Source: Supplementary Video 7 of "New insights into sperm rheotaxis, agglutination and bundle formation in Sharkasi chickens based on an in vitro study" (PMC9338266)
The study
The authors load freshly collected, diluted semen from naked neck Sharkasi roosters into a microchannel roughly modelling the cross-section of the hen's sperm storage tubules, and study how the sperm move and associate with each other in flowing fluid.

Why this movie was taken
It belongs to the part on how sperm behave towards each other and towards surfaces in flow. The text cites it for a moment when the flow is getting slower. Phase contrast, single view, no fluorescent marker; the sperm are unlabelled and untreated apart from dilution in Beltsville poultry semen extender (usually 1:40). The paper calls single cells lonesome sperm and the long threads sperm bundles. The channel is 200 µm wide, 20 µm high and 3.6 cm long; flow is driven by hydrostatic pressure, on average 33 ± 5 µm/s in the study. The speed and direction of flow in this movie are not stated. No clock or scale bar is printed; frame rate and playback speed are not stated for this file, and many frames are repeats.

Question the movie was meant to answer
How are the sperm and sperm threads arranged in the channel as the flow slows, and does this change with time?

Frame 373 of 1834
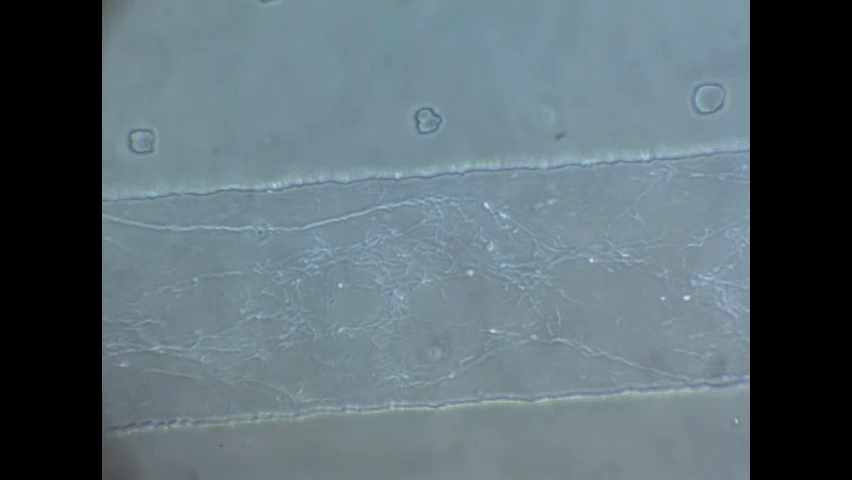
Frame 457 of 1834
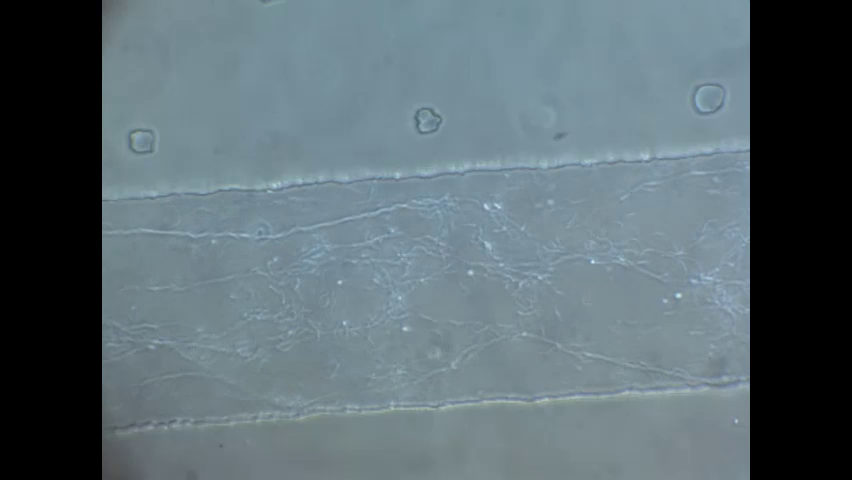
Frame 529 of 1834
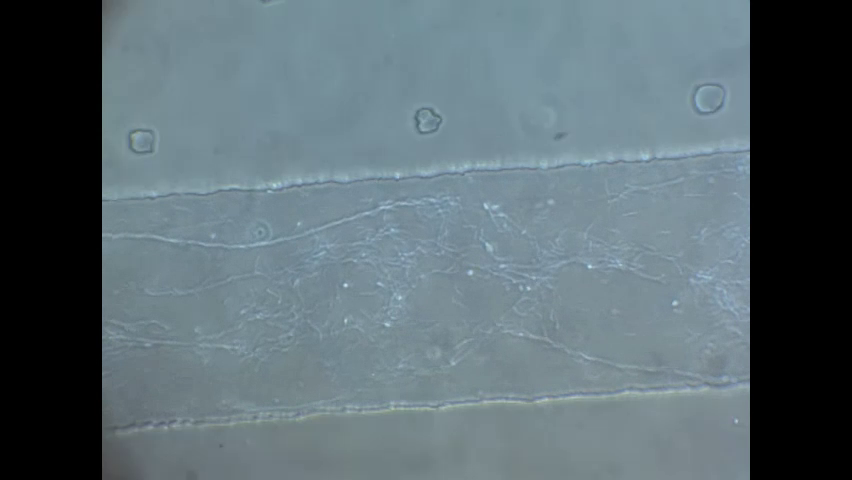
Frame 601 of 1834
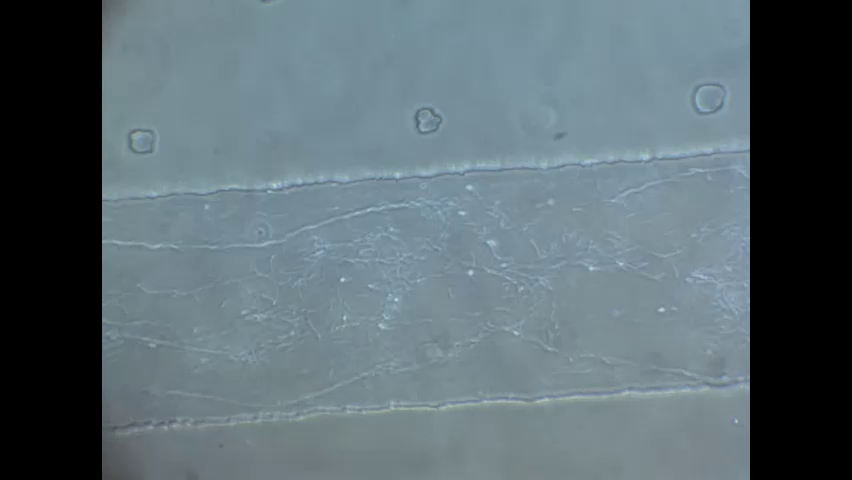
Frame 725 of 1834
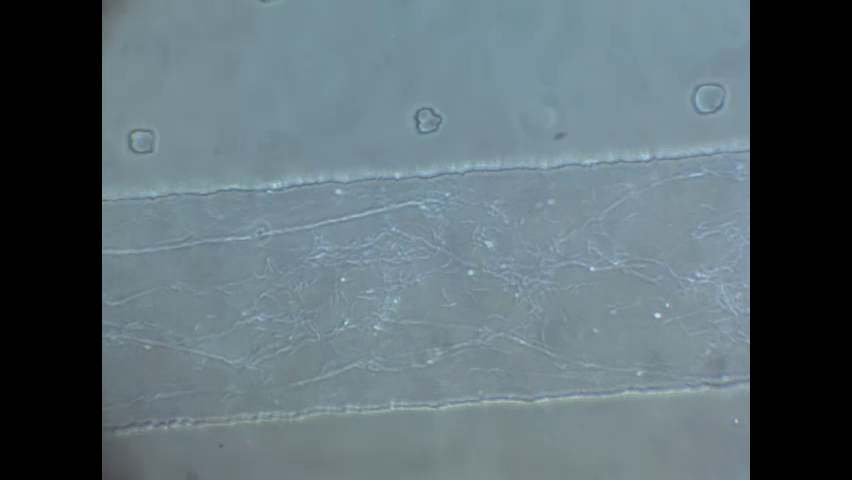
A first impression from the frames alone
One bright body can be followed for about 320 µm and speeds up rather than slows. Seen: the notes treat several drifting bodies separately, but the contact sheets suggest that one isolated body links up across most of the movie, in small steps through nearly empty fluid. It creeps only about 6 µm per 100 frames before frame 629, reaches roughly 40 µm per 100 frames around frames 943 to 1100, slows around 1204 to 1361, and then moves at about 25 to 35 µm per 100 frames. Inference: if it is passive, the local flow is not fading steadily, which matters because the movie is cited for slowing flow. It could instead have been tethered to tuft sperm at first, or sheltered by the tuft.

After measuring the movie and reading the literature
One drifting speck is held, then let go
In a channel of flowing rooster semen one bright speck can be followed through the whole film; it starts almost stopped beside a clump of sperm and later drifts in uneven bursts, probably because sperm hold or shelter it, since 10 of 11 other specks tracked nearby moved faster than it did at the same times.

The test that would settle this, inert beads with a recorded pressure head, cannot be run on the file, and no link between the speck and any sperm is resolved. The cause is therefore inferred.

Rooster sperm in this channel form tufts and threads that hold position against a leftward flow, while bright specks drift past. One speck was followed through the film: 449 of 459 decoded frames, no gap above 20 file frames. Crops support one identity at a close pass, a thread tip and the lower wall, where the link at 1689-1709 is the weakest. It is present from frame 1, touching the upstream tuft, and covers 330 µm after frame 373.

The motion is bursty. The speck is near zero at first, moves briefly at 16 µm per 100 frames, parks for 200 frames, creeps to about 700, reaches about 50 around 1050, slows to 12, rises to 39, then falls to 17. Picture repeats are uniform, so playback is not the reason.

It is a poor gauge of the flow. Of 11 lower-lane tracks, 10 were faster than the speck at the same time and 1 slower, at the speck's peak. These tracks were selected above 35 µm per 100 frames, so slower bodies are not represented, and some may be pieces of one body. They show no rise with time; they lean towards slowing, not significantly. So the reader's first inference, that flow was not fading, is not supported, while the alternative, early tethering or shelter, is.

Between those two the evidence is divided. For holding: contact with the tuft at the start and with a thread tip at the second pause, and a wobble of 1-3 µm with small upstream excursions, against 0.1 µm or less for stuck marks. Against: through most of both pauses a gap is visible, which favours shelter or needs an unseen tail. Depth in the 20 µm channel is unknown. Specks are not safe tracers anyway: 7 of 86 tracks run upstream, one of them along the lower wall for nearly 300 frames.

The paper says that threads catch sperm and stick to particles, and cites this film for net formation in slowing flow; Fig. 2D appears to be this field. No speck is tracked in what was read; Figures 3-7 were not opened. In Video 6, 1 of 11 tracks, a sperm, parks and then drifts off.

Verdict: a real observation on one body, an ordinary consequence of sticky sperm nets, of low interest.

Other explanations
A. Shelter: slow fluid beside the tuft and threads (about 30% as the main part). For: visible gap to the tuft while parked. Against: sideways jitter and upstream excursions; at 1200-1350 another body had crossed the same x range at 56, though 5-10 µm away.
B. Depth or side wall: near floor or roof a body moves slowly in a 20 µm channel (about 10%). For: the slowing after 1560 coincides with side-wall contact. Depth cannot be measured in this view.
C. The whole flow speeded up (under 5%). Against: free tracks show no rise. All 22 leftward tracks above 35: Spearman -0.29, p = 0.20. The 11 lower-lane tracks lean further the other way, early ones 46-80 and the last three 47, 42, 36; rank correlation from the a check list, worked by hand, about -0.56, not significant at 5%. A gentle slowing, as the paper's citation says, is therefore not excluded, and it counts against the reader's 'not fading steadily'.
D. Self-propelled or towed (about 5%). For: 7 of 86 tracks go upstream, among them a bright body on the lower wall moving from x 308 to 657 over frames 1033-1321.
E. Linking error or variable playback (under 3%). Against: checks, and the uniform beat in checks.

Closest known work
Nearest, opened: PMC9338266 (source): same channel, threads catch sperm and stick to particles. What is left as new is only one tracked body being slowed and let go, with numbers. PMC9640612 (opened): same group; Sharkasi bundles stick to walls and stationary objects and resist being swept; no drifting body. Not opened, title and opening only: PMC4031982 and PMC4804285, sperm rheotaxis; PMC4997318 and PMC4538384, bacterial streamers and flocs in creeping flow, a physical analogue; PMC10723115 and PMC11509676, passive tracers jostled by swimmers; PMC9591104, bull sperm bundling.

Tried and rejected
Wall detection in a check picked the image border and gave 0.70 µm/px; redone in a check (0.85). The lower wall fit has 9 px scatter, but its line agrees by eye with crops. Automatic tracking lost the body at the wall after 1689 and stuck to a mark at (349,406); replaced by a backward track from 1833. An 11.1-frame repeat was rejected as the beat of 4-frame sampling with 2.94-frame repeats. A single ambient speed per 200-frame window was too thin (0-5 tracks, none in two windows). My first version set holding at 75% and called the other specks' speed fairly steady; both are lowered, because contact is not visible in most of the parked time and the lower-lane tracks lean downward. Real µm/s cannot be given, since the frame rate is unknown.

